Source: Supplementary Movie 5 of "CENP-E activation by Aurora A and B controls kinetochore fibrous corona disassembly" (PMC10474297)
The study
The authors combine mutants, RNAi and inhibitors with live imaging of human cells to ask how phosphorylation of CENP-E, a microtubule plus-end-directed motor in the outermost kinetochore layer (the corona), affects that layer in mitosis.

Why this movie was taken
It tests the role of Spindly, an adaptor that recruits the motor dynein to kinetochores. U2OS cells express GFP-CENP-E T422A, which cannot be phosphorylated at the Aurora A/B site; in these experiments endogenous CENP-E is depleted. Top row: control siRNA (siCTRL). Bottom row: Spindly siRNA (siSPDLY). Left: GFP-CENP-E alone (grey). Right: merge of GFP-CENP-E (green), DNA (H2B-RFP, shown blue) and microtubules (SiR-tubulin, shown red). Spinning-disk confocal, maximum projections of z-planes 1 µm apart. Printed clock is hour:min, 00:00 to 01:04, 33 frames, so about 2 min apart. No scale bar is visible.

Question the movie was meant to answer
Where is GFP-CENP-E T422A over time in mitosis, how do the chromosomes behave, and does either differ between control and Spindly-depleted cells?

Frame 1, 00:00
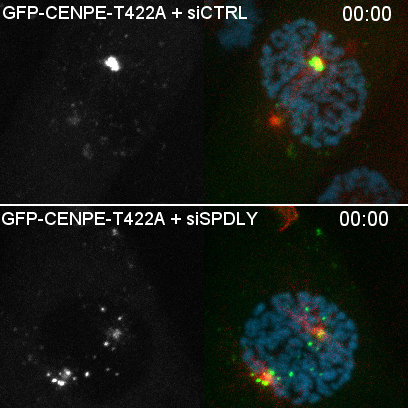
Both cells are in late prophase, before their kinetochores have met microtubules: H2B-RFP shows condensed, threadlike chromosomes still packed in a rounded nuclear outline, and SiR-tubulin marks two separated centrosomes, each organising microtubules beside or over the nucleus.

In human cells, nuclear envelope breakdown lets microtubules reach the chromosomes. Unattached kinetochores then build the corona, a meshwork of the RZZ complex and Spindly that also carries CENP-E and dynein. CENP-E walks toward microtubule plus ends, carrying polar chromosomes to the equator, while dynein pulls toward the poles and strips corona proteins off as attachments mature. T422A blocks Aurora phosphorylation of CENP-E. Removing Spindly should take dynein off kinetochores and also impair corona expansion, so the comparison asks whether the mutant's behaviour depends on either.

For now, GFP-CENP-E T422A is mostly near centrosomes rather than in the paired dots expected of kinetochores. In the control cell it forms one intense mass on one centrosome, with little at the other; in the Spindly-depleted cell, smaller puncta surround both. Probably this is a pre-existing motor pool gathered along microtubules. Other prophase T422A cells with Spindly in this study also carry one dominant mass, whereas two other Spindly-depleted ones, both also treated with a CENP-E inhibitor, show only small puncta. The difference may therefore depend on Spindly rather than on chance, though these are few cells and display settings may differ. The dim GFP background over the Spindly-depleted nucleus suggests that its envelope still excludes the motor.

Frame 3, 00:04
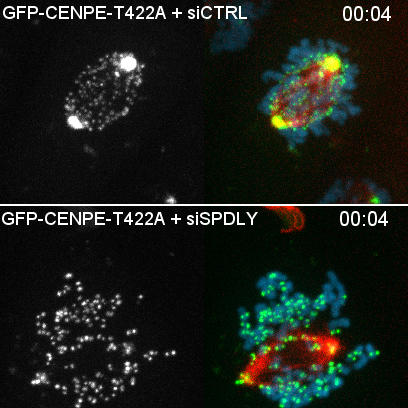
Both cells enter prometaphase: by 00:02 the chromosomes have broken out of their rounded nuclear outline and microtubules have invaded the space, so the envelope has opened. GFP-CENP-E T422A now loads onto kinetochores, but its distribution diverges.

In the control cell, CENP-E gathers at both poles, including the one nearly empty before, while kinetochore dots stay comparatively dim. These kinetochores form an oval shell around the young spindle with chromosome arms pointing outward, as expected if microtubules have captured them laterally. In the Spindly-depleted cell, kinetochore dots brighten nearly threefold between 00:02 and 00:04, many paired, while the poles gain little. Many chromosomes lie well away from the bipolar spindle.

The difference fits Spindly-recruited dynein drawing kinetochores onto the spindle and stripping CENP-E toward the poles, although neither dynein nor transport is seen directly here. The study's faster recording of this mutant, at 10 s intervals, does follow a CENP-E comet to a pole at this stage, over about half a minute, so most such transfer would pass unseen between these 2 min frames. A neighbouring nucleus in the control field also carries one bright CENP-E mass, so the polar pool is not peculiar to this control cell. Spindly is evidently not needed for the mutant to reach kinetochores.

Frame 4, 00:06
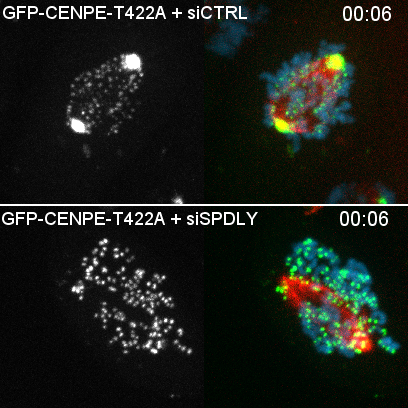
The two cells diverge further in where they hold CENP-E. In the control, GFP-CENP-E T422A continues to shift from kinetochores to poles: both polar masses stay intense, while the kinetochore dots around the spindle fade. This fits ongoing stripping by dynein soon after capture, well before the chromosomes have aligned. The saturated poles cannot show how much motor has arrived.

In the Spindly-depleted cell, kinetochores keep bright, often paired CENP-E dots, including many overlapping the spindle, so microtubule contact alone has not removed the motor. Bright puncta around one pole may be polar kinetochores rather than a stripped pool, since they remain discrete and some overlap H2B-RFP.

This spindle has also swung by roughly 50° with its chromosomes, which now sit in a tighter group along its flanks. Chromosomes can therefore gather without Spindly, perhaps through CENP-E, microtubule capture or cell rounding. The turn may be whole-cell movement, so I would not assign it to Spindly loss.

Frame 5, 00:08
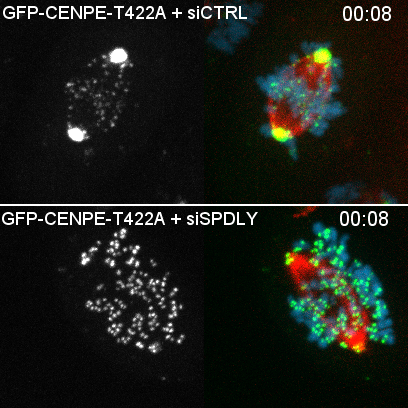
The control cell begins gathering its chromosomes toward the spindle equator while its kinetochores lose still more GFP-CENP-E T422A. H2B-RFP now concentrates between two clearer microtubule-rich half-spindles, with some chromosomes still beside the poles, and the remaining CENP-E dots are fainter and mostly central. Congression is therefore starting despite low kinetochore CENP-E, perhaps because enough motor remains or because end-on attachments are moving these chromosomes.

The Spindly-depleted cell retains bright, often paired kinetochore dots, but its chromosomes stay spread along most of the spindle's length, many on its outer flanks. Abundant CENP-E has not yet produced comparable alignment; without dynein, initial capture may be less efficient, though one cell cannot exclude a simple delay.

At the tips of its poles, small CENP-E clusters lack obvious overlapping H2B-RFP, so I should correct my earlier reading: some may be a minor pole-bound pool rather than polar kinetochores. Both spindles turn slightly, so turning is not specific to Spindly loss.

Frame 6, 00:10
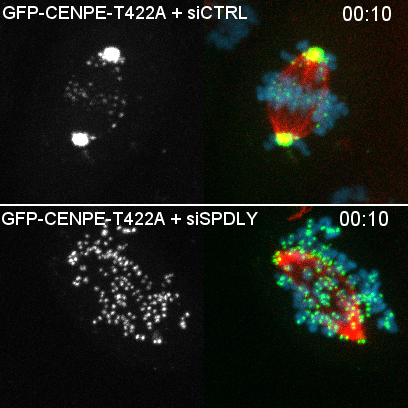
The control cell makes fast progress in congression: within two minutes most H2B-RFP has condensed into an irregular band across the equator, leaving two clear half-spindles. A few chromosomes remain beside both poles, so alignment is incomplete. Its equatorial kinetochores keep only faint GFP-CENP-E T422A while both poles stay saturated. Bulk alignment is therefore proceeding with little visible motor, probably helped by maturing end-on attachments; the stragglers are the chromosomes thought to need CENP-E most.

In the Spindly-depleted cell, capture advances but alignment does not. Along one flank, more kinetochores now border the spindle with chromosome arms pointing outward, suggesting lateral attachment without Spindly-recruited dynein. Their CENP-E remains bright, as it does on chromosomes still off the spindle, so contact is still not emptying them.

At one pole tip, the earlier hazy cluster now separates into two parts: a bright discrete pair, probably a kinetochore pair although no H2B-RFP is obvious with it, and a faint diffuse patch over the pole itself. The patch is not dot-like, so it is more likely a small pole-bound CENP-E pool that persists without Spindly, far weaker than the control's masses.

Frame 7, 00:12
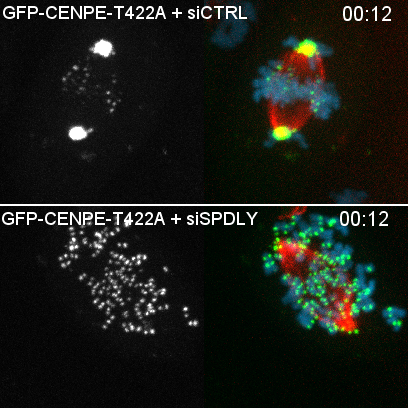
In the Spindly-depleted cell, chromosomes begin to sort into two populations. Many now crowd the middle of the spindle, leaving part of one half-spindle freer of H2B-RFP, so some congression has probably begun, though it is partial and far from a plate. Others remain outside: a group sits beside and beyond that same pole, and a small cluster near the opposite pole is now clearly separated from the spindle, partly because the spindle itself shifted. These outliers look weakly held or uncaptured, as might follow without kinetochore dynein to reel them in. Both populations keep bright, often paired GFP-CENP-E T422A, so retention does not depend simply on being unattached.

The control cell's equatorial band changes little, and chromosomes persist at both poles, so the rapid bulk phase is followed by stalled stragglers. The discrete CENP-E dots near one pole have largely disappeared, consistent with further stripping, although the saturated polar mass could hide some. If these polar kinetochores really have lost the motor, that could explain why they stay there.

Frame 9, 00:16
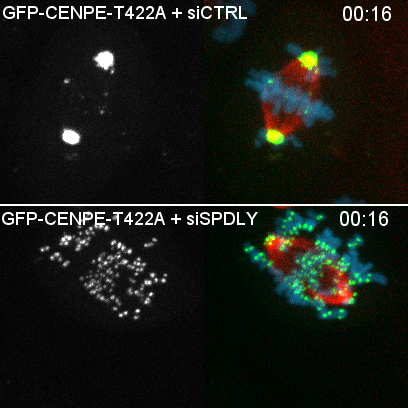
The control cell's equatorial kinetochores have now shed nearly all visible GFP-CENP-E T422A: the dots thin out steadily, leaving only a few, while both poles stay saturated. The chromosomes nevertheless tighten into a narrower plate, so those already near the equator need little detectable motor to stay there. The chromosomes at both poles remain stranded.

In the Spindly-depleted cell, the central chromosomes gather into a looser band and both half-spindles become clearer. The separated cluster is still apart at 00:14 but has apparently joined the spindle flank by 00:16. My suggestion that such outliers are uncaptured for want of kinetochore dynein was therefore too strong; microtubule capture, CENP-E or cell rounding could have brought it in.

Many kinetochores in the central band now look dimmer than those at the periphery and near the poles. Some CENP-E may thus leave as attachments mature, even without Spindly, though far less than in the control, and it does not build comparable polar masses.

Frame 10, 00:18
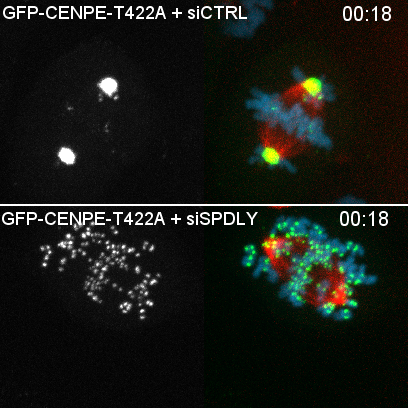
The Spindly-depleted cell continues slow congression. Its central kinetochores draw into a narrower band, and the half-spindles on either side become clearer, so this cell can build a plate without Spindly, only later than the control. A large share of chromosomes remains around both poles and along the flanks, and one small cluster beside a pole now stands clear of the spindle. Their kinetochores still carry bright GFP-CENP-E T422A, while those in the band are generally dimmer, which again fits partial loss as attachments mature. Having CENP-E is thus not enough to bring polar chromosomes in quickly.

The control plate holds its shape and its last equatorial CENP-E dots fade further, while the whole spindle shifts, poles and chromosomes together. Chromosomes remain at both poles. Two small CENP-E dots now sit over H2B-RFP beside one pole, probably kinetochores, so my suggestion that the polar stragglers had lost the motor was too absolute: some apparently keep a little, yet remain there.

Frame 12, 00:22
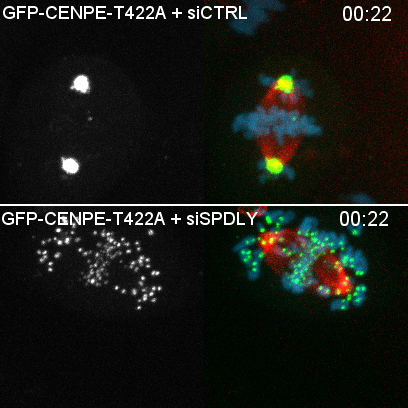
The two cells settle further into their contrasting states. The control plate stays compact as the spindle turns about 20° with plate and poles together and its length hardly changes, so this is reorientation, not elongation. Chromosomes remain at both poles. A small GFP-CENP-E T422A pair near one pole at 00:18 may be the pair seen between pole and plate at 00:20 and on the plate at 00:22. If so, a polar chromosome still carrying some motor has congressed, but an old equatorial dot could also have reappeared, and H2B-RFP remains near that pole.

In the Spindly-depleted cell, the central band tightens again, and its kinetochores are dimmer than those outside it, strengthening the link between alignment and partial CENP-E loss. Chromosomes outside the band form distinct clusters behind and beside the poles, their kinetochores still bright, and one now stands apart from the end of the band. The poles still gather no control-like mass, so the missing step is probably dynein-driven transport there.

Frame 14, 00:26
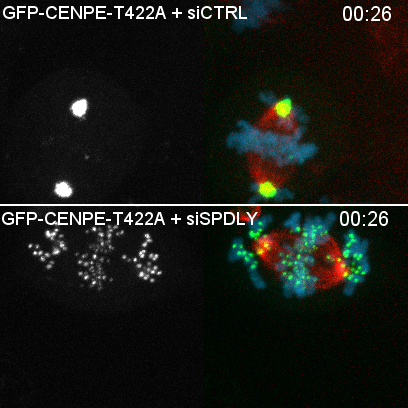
The Spindly-depleted cell resolves its chromosomes into three groups: a central band and an arc around each pole. The trail that linked the band to one pole at 00:22 breaks up by 00:26, with most of its chromosomes now in that polar arc, including the cluster I described as standing apart from the band. Chromosomes can therefore gather around a pole without Spindly, perhaps through microtubule shortening or residual dynein, although the spindle's roughly 15° turn and possible tilt may exaggerate this. Polar kinetochores still carry the brightest GFP-CENP-E T422A, yet show no clear mass movement to the equator. The band is dimmer overall but uneven, and looks looser at 00:26, so alignment remains incomplete.

The control spindle shifts without elongating, with its polar masses and stranded chromosomes still in place. Its lone CENP-E dot moves steadily away from the pole it may have left, from about 40% to 57% of the pole-to-pole distance, so by 00:26 it has passed the plate's midline toward the opposite pole, and it is dimming. Late congression alone would bring a kinetochore to the plate rather than through it, so the dot may be stripped motor heading to the other pole; it still overlaps H2B-RFP, however, and a kinetochore on a tilting or oscillating plate remains possible.

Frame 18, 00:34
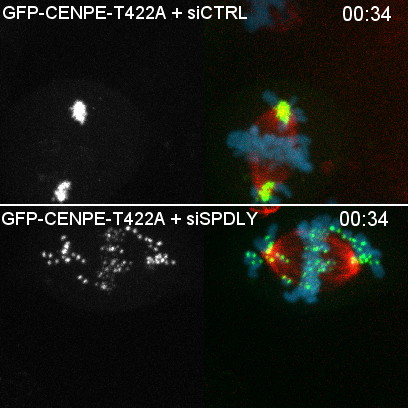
The Spindly-depleted cell now brings polar chromosomes to the equator. At 00:28–00:30, chromosomes appear inside one half-spindle, then approach the band, which tightens markedly by 00:30. From the other pole, a chromosome appears to travel round the spindle's outside and join the plate by 00:32, its GFP-CENP-E T422A dot leading and its arm trailing. By 00:34, bright kinetochores form a trail from one pole toward the plate, and a pair follows the opposite flank. This fits CENP-E walking toward plus ends. In the study's Spindly-depleted T422A cells whose CENP-E was also inhibited, polar chromosomes largely stay put, which supports a working mutant motor here. Yet polar chromosomes can also leave by forming end-on attachments, and T422A cells with Spindly start congression about as poorly as CENP-E-depleted ones [PMC12540835]. My earlier view that the polar groups showed no clear movement no longer holds, although chromosomes remain at both poles.

The control makes no comparable progress. Its chromosomes stay at both poles; its lone dot, now faint, lies further toward the opposite pole at 00:28 and is gone by 00:30. From 00:32, one polar CENP-E mass becomes lobed and stretches toward the plate; the other also elongates by 00:34. The accumulated motor may be spreading along microtubules, or the poles may be changing shape.

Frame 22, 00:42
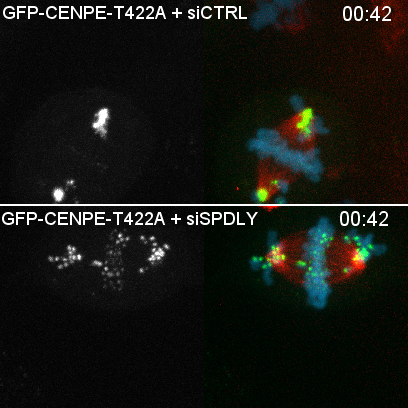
The control cell now suggests that its polar CENP-E masses are not purely a stripped pool. At one pole, the lobe of GFP-CENP-E T422A separates by 00:38–00:42 into small, dimming dots beside a chromosome, leaving a compact polar mass. These dots are probably kinetochores starting toward the plate while still losing motor. The other mass also sends a dotted tail plateward over H2B-RFP. Kinetochores hidden in the masses therefore fit better than my idea of motor spreading along microtubules, though clumps of stripped motor could look similar. Meanwhile the saturated cores of the two masses have shrunk to about half their area at 00:26; the Spindly-depleted cell's unaligned kinetochores have dimmed little, so photobleaching alone is unlikely, and the control poles are probably dispersing or releasing CENP-E. No straggler clearly reaches the plate yet.

The Spindly-depleted cell keeps delivering chromosomes. One flank pair merges with the plate by about 00:38, and another pair crosses most of its half-spindle, slowing near the plate. The plate narrows and its kinetochores dim further by 00:42, as expected if alignment releases CENP-E without Spindly. Congression remains piecemeal: bright kinetochores persist at both poles. Dots clustering tightly on one pole have little matching H2B-RFP, so a modest polar pool is again possible.

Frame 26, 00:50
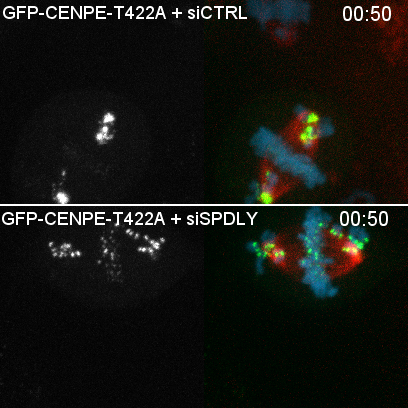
The Spindly-depleted cell now sends chromosomes out from one pole, as expected if kinetochores that keep CENP-E can walk out along spindle microtubules. Two bright GFP-CENP-E T422A groups there, one on each flank, cross most of the half-spindle by 00:44 and join the plate's edge by about 00:46. Another pair leaves the same pole by 00:48 and moves plateward along the outer spindle, with H2B-RFP. Most chromosomes of that polar group are nevertheless still there at 00:50. The opposite pole's chromosomes barely advance, though a pair that had stalled beside the plate merges with it. Congression is therefore chromosome by chromosome.

The control's stragglers move much less. The dot beside one chromosome stays within the same part of the half-spindle and fades after 00:46, with faint dots between it and the pole by 00:50; these could be stripped motor or other kinetochores. The other polar mass splits into a polar cluster and a plateward cluster over H2B-RFP, further supporting hidden kinetochores. Some stragglers thus carry considerable motor yet progress slowly, possibly because dynein opposes them or strips the motor as they go.

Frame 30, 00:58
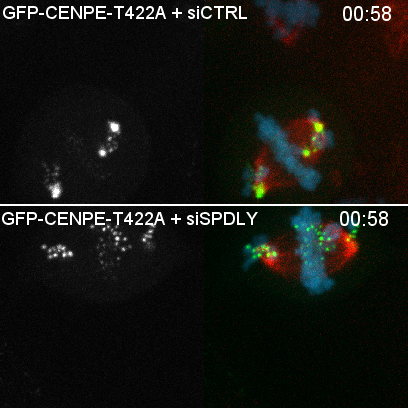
The Spindly-depleted cell now empties most of one pole in a wave: the pair travelling along the outer spindle reaches the plate's edge by about 00:54, while more kinetochores leave the pole through the half-spindle. By 00:58 many bright GFP-CENP-E T422A dots lie beside the plate, with a bulk of H2B-RFP trailing poleward, and only a few remain at that pole. Their departure uncovers a faint, diffuse CENP-E patch on the pole itself, so a small polar pool does exist without Spindly. Kinetochores leading their chromosomes fit plus-end walking by retained CENP-E. Yet the opposite pole still holds about ten bright kinetochores, so having the motor is not sufficient; perhaps they lack suitable microtubule tracks.

In the control, the plateward CENP-E cluster moves from about 23% to 31% of the pole-to-pole distance, nearing the plate as a compact spot and leaving fainter dots over H2B-RFP. Some control stragglers can therefore perhaps advance, more than I last implied. Those dots could be other kinetochores or motor being stripped poleward. The polar masses themselves keep shrinking. Stragglers persist, and neither spindle shows anaphase.

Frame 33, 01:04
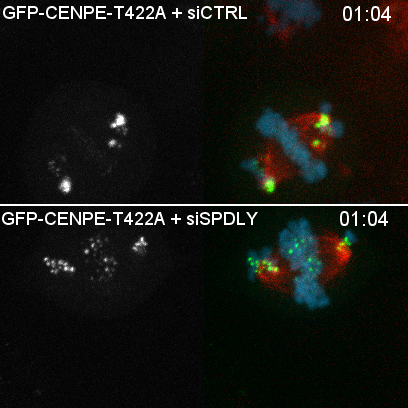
The Spindly-depleted cell absorbs its wave of congressing chromosomes: by 01:00–01:02 the trailing H2B-RFP has merged with the plate, which becomes broader and irregular. GFP-CENP-E T422A dots are now scattered over the plate and mostly dimmer than those at the poles, consistent with partial loss after arrival even without Spindly. About ten bright kinetochores remain at one pole, and a few with a small chromosome at the other.

In the control, the compact CENP-E cluster near the plate stops advancing and slips slightly poleward, from about 32% to 27% of the pole-to-pole distance between 01:00 and 01:04, dimming with little H2B-RFP beneath it. The DNA seen beside it at 00:58 has apparently joined the plate, so I read the cluster too simply as an advancing straggler; it may be motor left behind or being carried back by dynein, though the shift is small and a hidden kinetochore remains possible. The polar masses have lost most of their saturated cores, while the Spindly-depleted cell's unaligned kinetochores stay bright. Stragglers persist at both poles.

Neither cell enters anaphase by the end, consistent with continued checkpoint signalling from unaligned chromosomes.

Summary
Kinetochores load CENP-E to move chromosomes toward microtubule plus ends, while Spindly-recruited dynein is known to strip corona proteins toward the poles. At 00:00, both cells were in late prophase, with GFP-CENP-E T422A mainly near the centrosomes; nuclear envelopes had opened by 00:02. In the control, CENP-E then filled both poles as kinetochore dots faded. Most chromosomes formed a band by 00:10 and a tight plate by 00:16–00:18, but stragglers stayed at both poles. From about 00:32 the polar masses partly broke up, and their saturated cores shrank to less than a fifth by 01:04; some probably included kinetochores.

In the Spindly-depleted cell, kinetochores kept bright, often paired CENP-E dots, and the poles gained only faint patches. Chromosomes aligned slowly: a loose band by 00:16–00:18, a clear plate by about 00:30–00:42, then individual chromosomes and a late wave (00:54–01:02) from one pole. Aligned kinetochores dimmed, as expected if attachment also releases CENP-E without Spindly. Neither cell entered anaphase by 01:04, probably because unaligned chromosomes kept the checkpoint active.

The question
The movie answers clearly for these two cells, but only partly in general. With Spindly, GFP-CENP-E T422A accumulates at poles and leaves kinetochores early (00:04–00:18); after Spindly depletion, it stays on kinetochores, most strongly on unaligned ones (00:10–01:04). Chromosome behaviour differs too: the control makes a plate quickly but strands polar chromosomes, whereas the depleted cell aligns later and delivers many polar chromosomes piecemeal (00:28–01:02), without finishing. Stripping by Spindly-dependent dynein fits best, and the study's faster T422A recording follows a CENP-E comet to a pole. Dynein is not imaged, however, and Spindly loss may itself alter the corona and microtubule capture. Poleward flux has been proposed for drug-inhibited CENP-E, which reaches the poles even after ZW10 RNAi [PMC10630089]; the Spindly dependence here argues against flux alone. With one cell per condition and no wild-type CENP-E, this movie alone cannot show that T422A causes premature stripping. In the study's companion movie, a wild-type cell forms no such lasting polar masses and reaches anaphase, while a T422A cell repeats the control's behaviour.

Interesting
1. CENP-E lies near centrosomes before envelope breakdown, almost all at one in the control (00:00). Other T422A cells with Spindly in the study also show one dominant mass, while Spindly-depleted ones show small puncta. This may be a dynein-carried pool that needs Spindly even before kinetochores are exposed, or kinetochore-free motor aggregating. The pattern recurs in a few cells, but its cause is uncertain. Inhibiting dynein or depolymerising microtubules in prophase, with and without Spindly and many cells scored, would test it.

2. In the depleted cell, kinetochores with bright CENP-E leave the two poles unequally: one largely empties by 00:58, while about ten remain at the other. In the study's two Spindly-depleted T422A cells given CENP-E inhibitors, kinetochores remain at both poles to 01:30, so motor activity probably matters, yet motor retention seems insufficient; track stability or attachment state may decide. I am fairly sure of the asymmetry, not its cause. Kinetochore tracking with tubulin-modification and end-on attachment markers could test this.

3. In the control, a compact CENP-E cluster nears the plate by 00:58, then slips slightly poleward and dims, with little H2B-RFP by 01:04. It could be a detached corona fragment held or carried by dynein. I am not very confident, since the shift is small and a kinetochore could be hidden. Co-imaging an inner-kinetochore marker, RZZ and dynein, with acute dynein inhibition, would distinguish these.

